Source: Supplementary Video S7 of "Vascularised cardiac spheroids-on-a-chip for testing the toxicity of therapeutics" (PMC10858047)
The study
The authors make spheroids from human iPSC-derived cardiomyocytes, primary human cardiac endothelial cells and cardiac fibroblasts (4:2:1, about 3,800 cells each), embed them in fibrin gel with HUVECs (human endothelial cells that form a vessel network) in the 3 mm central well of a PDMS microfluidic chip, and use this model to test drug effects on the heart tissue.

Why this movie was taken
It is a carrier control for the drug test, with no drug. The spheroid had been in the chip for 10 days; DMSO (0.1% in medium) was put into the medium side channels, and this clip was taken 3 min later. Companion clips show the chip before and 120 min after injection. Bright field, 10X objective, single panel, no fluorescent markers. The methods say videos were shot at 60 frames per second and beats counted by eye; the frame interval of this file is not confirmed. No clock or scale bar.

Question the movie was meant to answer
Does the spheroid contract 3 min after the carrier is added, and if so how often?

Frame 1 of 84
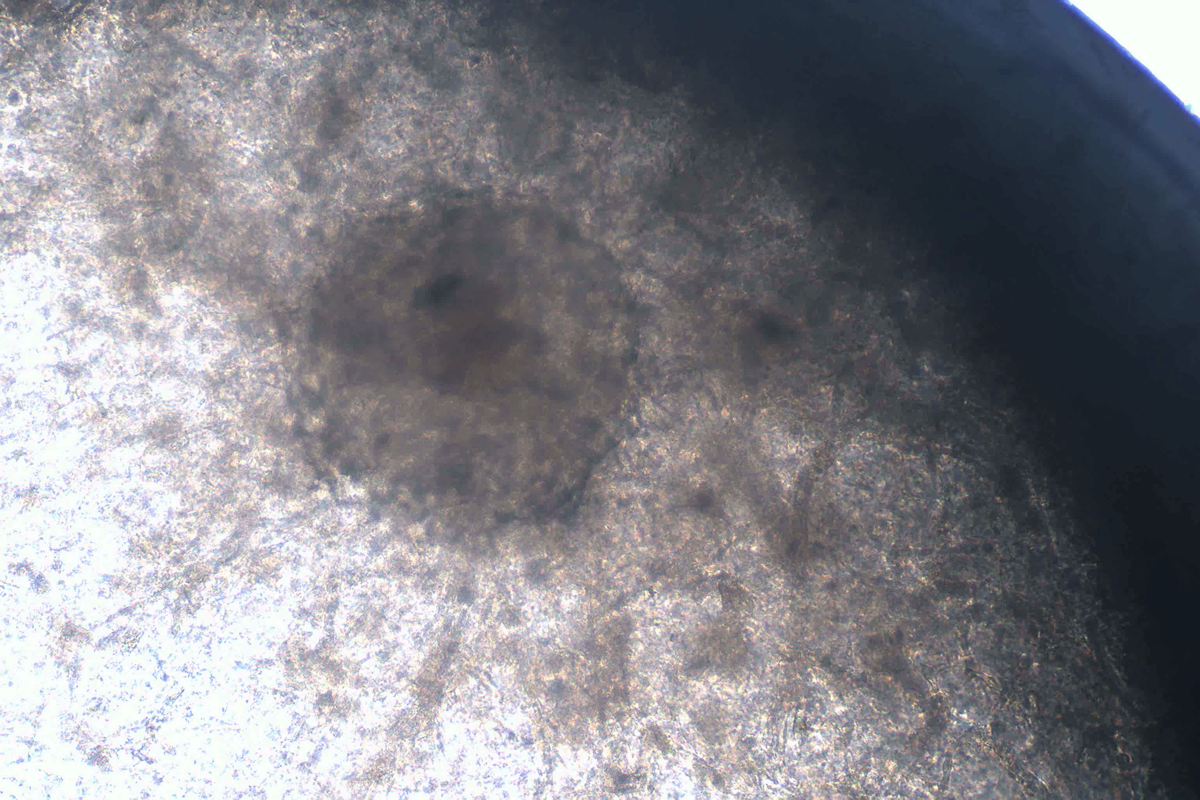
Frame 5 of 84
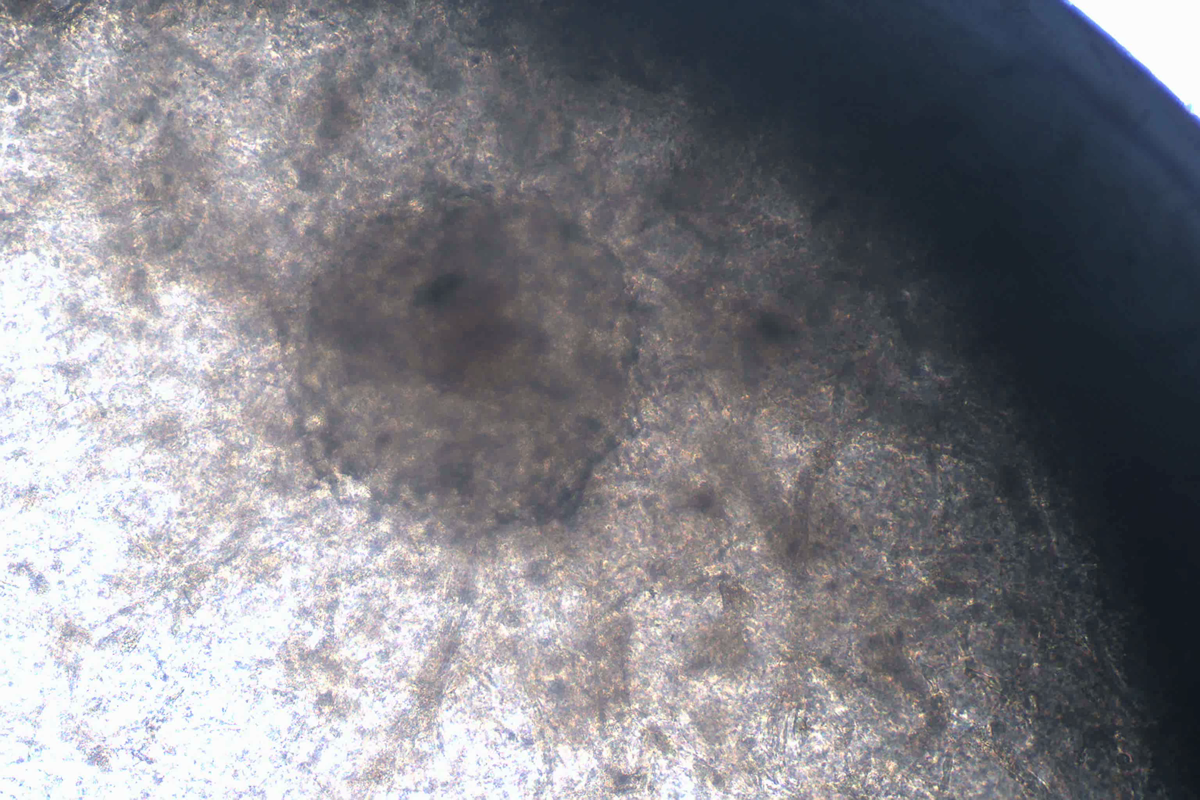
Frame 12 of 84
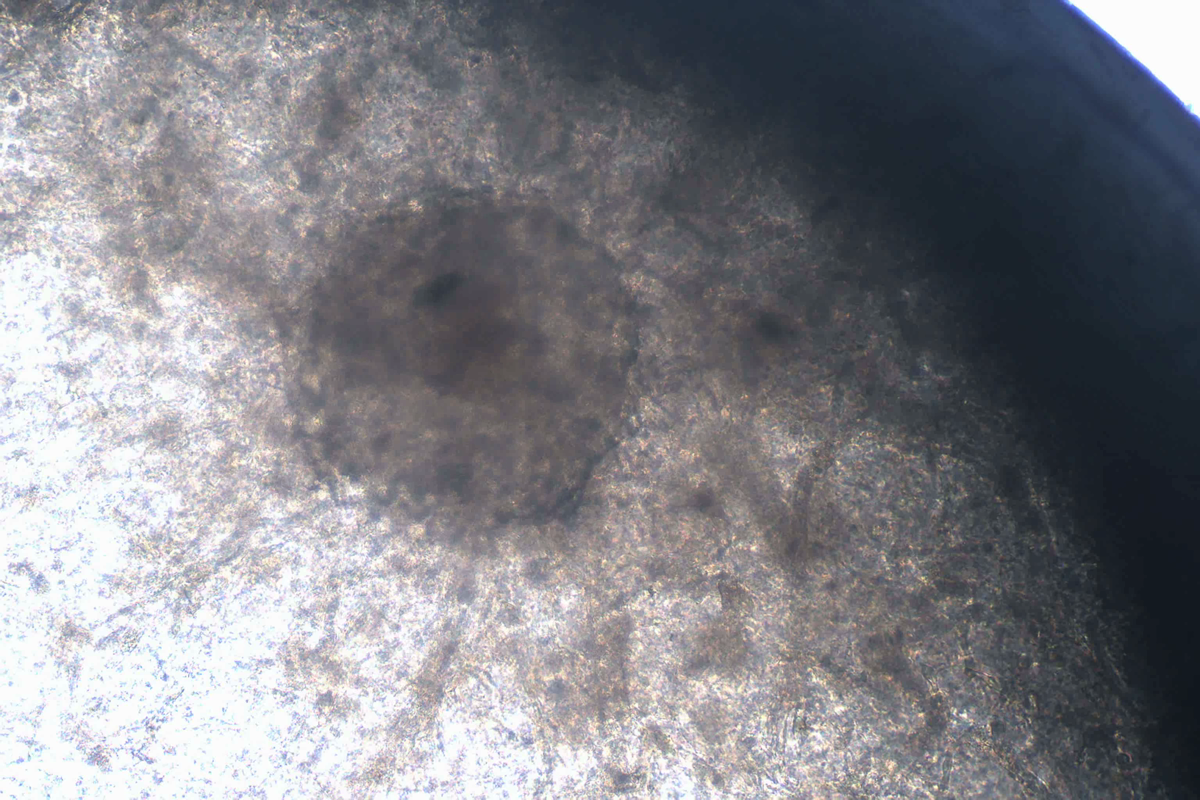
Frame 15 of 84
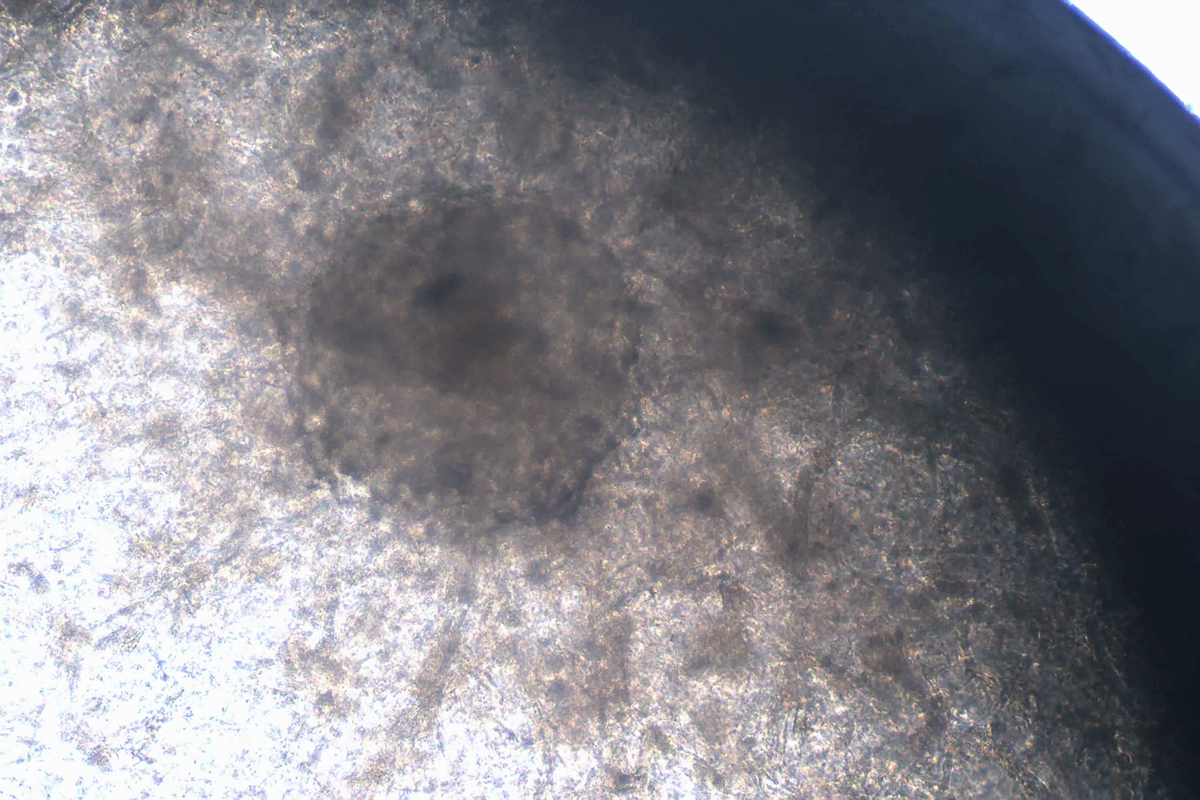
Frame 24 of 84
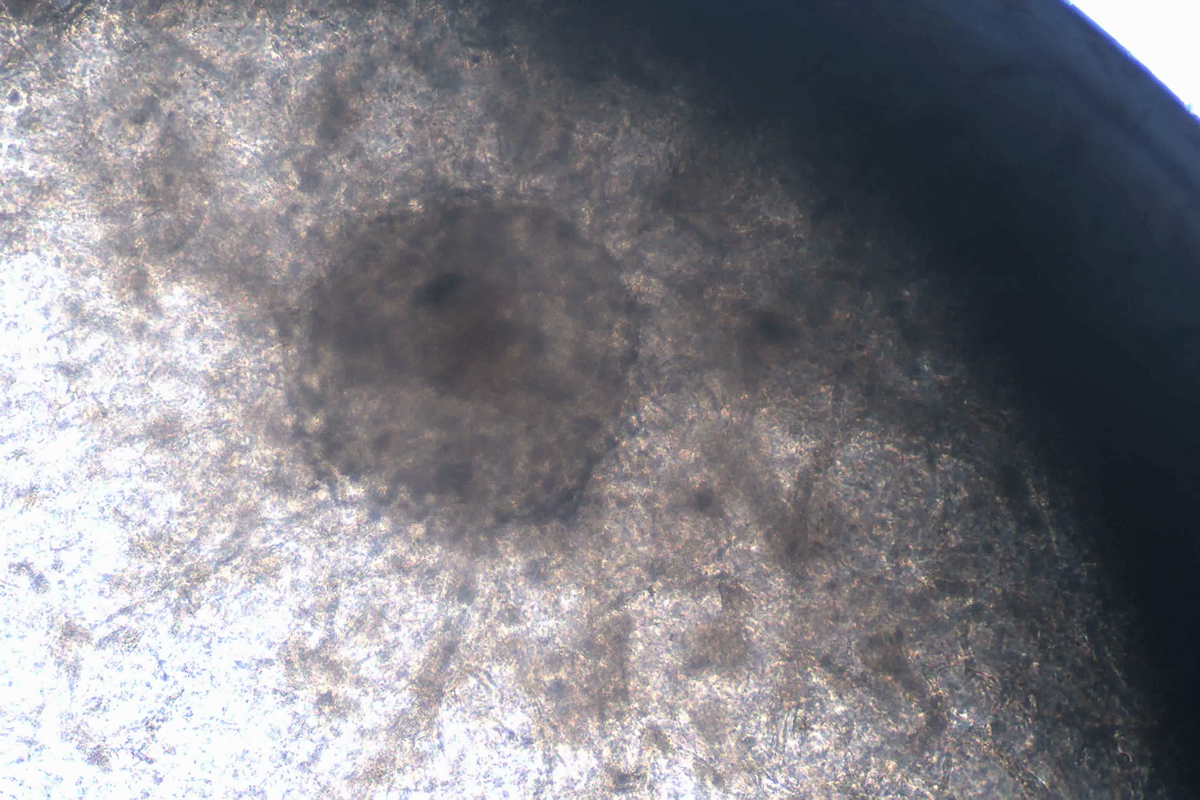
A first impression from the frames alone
A drug-free carrier control whose beat interval differs sharply from its companion clips. The frames show contraction peaks at 12, 24, 36 to 37, 49, 61 and 73, a mean interval of 12.2 frames. The notes give 6.0 frames before injection and 6.5 at 120 min. If the three files share one frame interval, the heart tissue beats about half as fast 3 min after the carrier and has largely recovered by 120 min. From established knowledge, pacemaking in cardiomyocytes is sensitive to temperature, ions, stretch and medium exchange, so the injection itself could slow it without any DMSO pharmacology. It would matter because the same transient would be embedded in every early drug reading. Confidence is low to moderate because the frame interval is unconfirmed.

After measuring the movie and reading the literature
Heart spheroid briefly slows after carrier injection
Three minutes after a drug-free carrier solution was added, the clip of the mini heart tissue shows it beating about half as fast as before, with nearly full recovery by two hours; the paper already plots this dip.

Two tests that would settle the cause cannot be run: there is no sham injection, and no record of temperature, pH or time. The claim kept is therefore narrow.

The drug-free spheroid in this clip beats steadily but slowly. Six contraction peaks, at frames 12, 24, 37, 49, 61 and 73, give a mean interval of 12.2 frames. The companion before injection shows 14 peaks at 5.9 frames, and the 120-min clip 20 peaks at 6.5. If the clips share a clock, the rate is 0.49 of baseline at 3 min and about 0.92 by 2 h.

Two artefacts could mimic this. First, compression produces a step every 12 frames, close to this beat period. Tracking tissue displacement and dropping every frame beside a step still gives 6.0, 12.35 and 6.5 frames. The before clip sits at exactly half the step, so it is the least independent; the vandetanib clips, off the grid, slow in the same way. Second, the frame interval might differ. Near-duplicate frames recur at almost the same indices in all six files, and contraction width grows 1.5-fold while the interval doubles. Both oppose a two-fold clock error, though the cadence gives a ratio, not seconds, and the widths are coarse. Whether the three clips show one spheroid is probable, not proven.

Slowing appears in 2 of 2 device pairs, one drug-free and one with vandetanib (6.7 to 11.3 frames). Recovery was counted in 1 of 1 late clip. The suspension clip was weak and lacked its baseline.

The source paper already reports this. Fig. 7 plots the DMSO device group falling from about 40 to 25 beats/min at 3 min, then recovering. The text gives 0.64 for carrier, not significantly different from vandetanib, calls it an initial transient drop, and credits DMSO susceptibility in the chip. Supplementary Figs S9, S10 and S11 add no rate data on the carrier. This clip is stronger than the mean drop and recovers less than the mean. Published means imply about 4 frames per second for the before clip and 5.3 for the others, a mismatch I cannot resolve; neither fits 60.

The cause is inference. Handling or cooling is plausible: no washout is described before recovery, and human iPSC cardiomyocyte rate changes on average 0.063 Hz per degree. Against it, suspension spheroids fell only to 0.93. I rate the slowing real, its cause open, and the finding already in print.

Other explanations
1. Unequal frame intervals. For: no timestamps; the stated 60 fps does not fit; 25% mismatch for S6 against Fig. 7. Against: same duplicate cadence in 6 of 6 files, width test. About 5% for a two-fold difference.
2. Compression artefact. For: step of 12 frames near the S7 period; S6 at exactly half. Against: displacement with step frames removed keeps both periods, and S13 slows off the grid. About 1%.
3. Different spheroid in S7. For: focus and field differ, dark debris seen in S6 and S8 is not clear in S7. Against: similar central pigment and position, captioned as one series. About 10-15%; it would weaken the 0.49 ratio, not Fig. 7.
4. DMSO pharmacology. About 25%; not separable from handling without a sham.

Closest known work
PMC10858047 (source, opened): same finding and clips, plotted with n of at least 3; differs only in attributing it to DMSO. Nothing about the slowing is left as new; only the untested handling explanation is outside it. PMC10098744 (opened): hiPSC-CM rate rises linearly with temperature; no injection or carrier transient. PMC5891061 (vehicle passages opened): vandetanib with vehicle controls; no before/after vehicle rate seen. PMC5773645 (DMSO passages opened): rate after 2 days with DMSO control. PMC3960278 (abstract only): 0.05% DMSO and neuronal excitability.

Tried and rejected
Drift-uncorrected peaks failed on S6 and S8. Compression artefact tested twice and rejected. Unequal frame interval judged unlikely. Two displacement scripts failed on library errors before a check succeeded. S9 not openable. Literature searches found no paper on a 3-min carrier transient in cardiac spheroids: a weak negative.

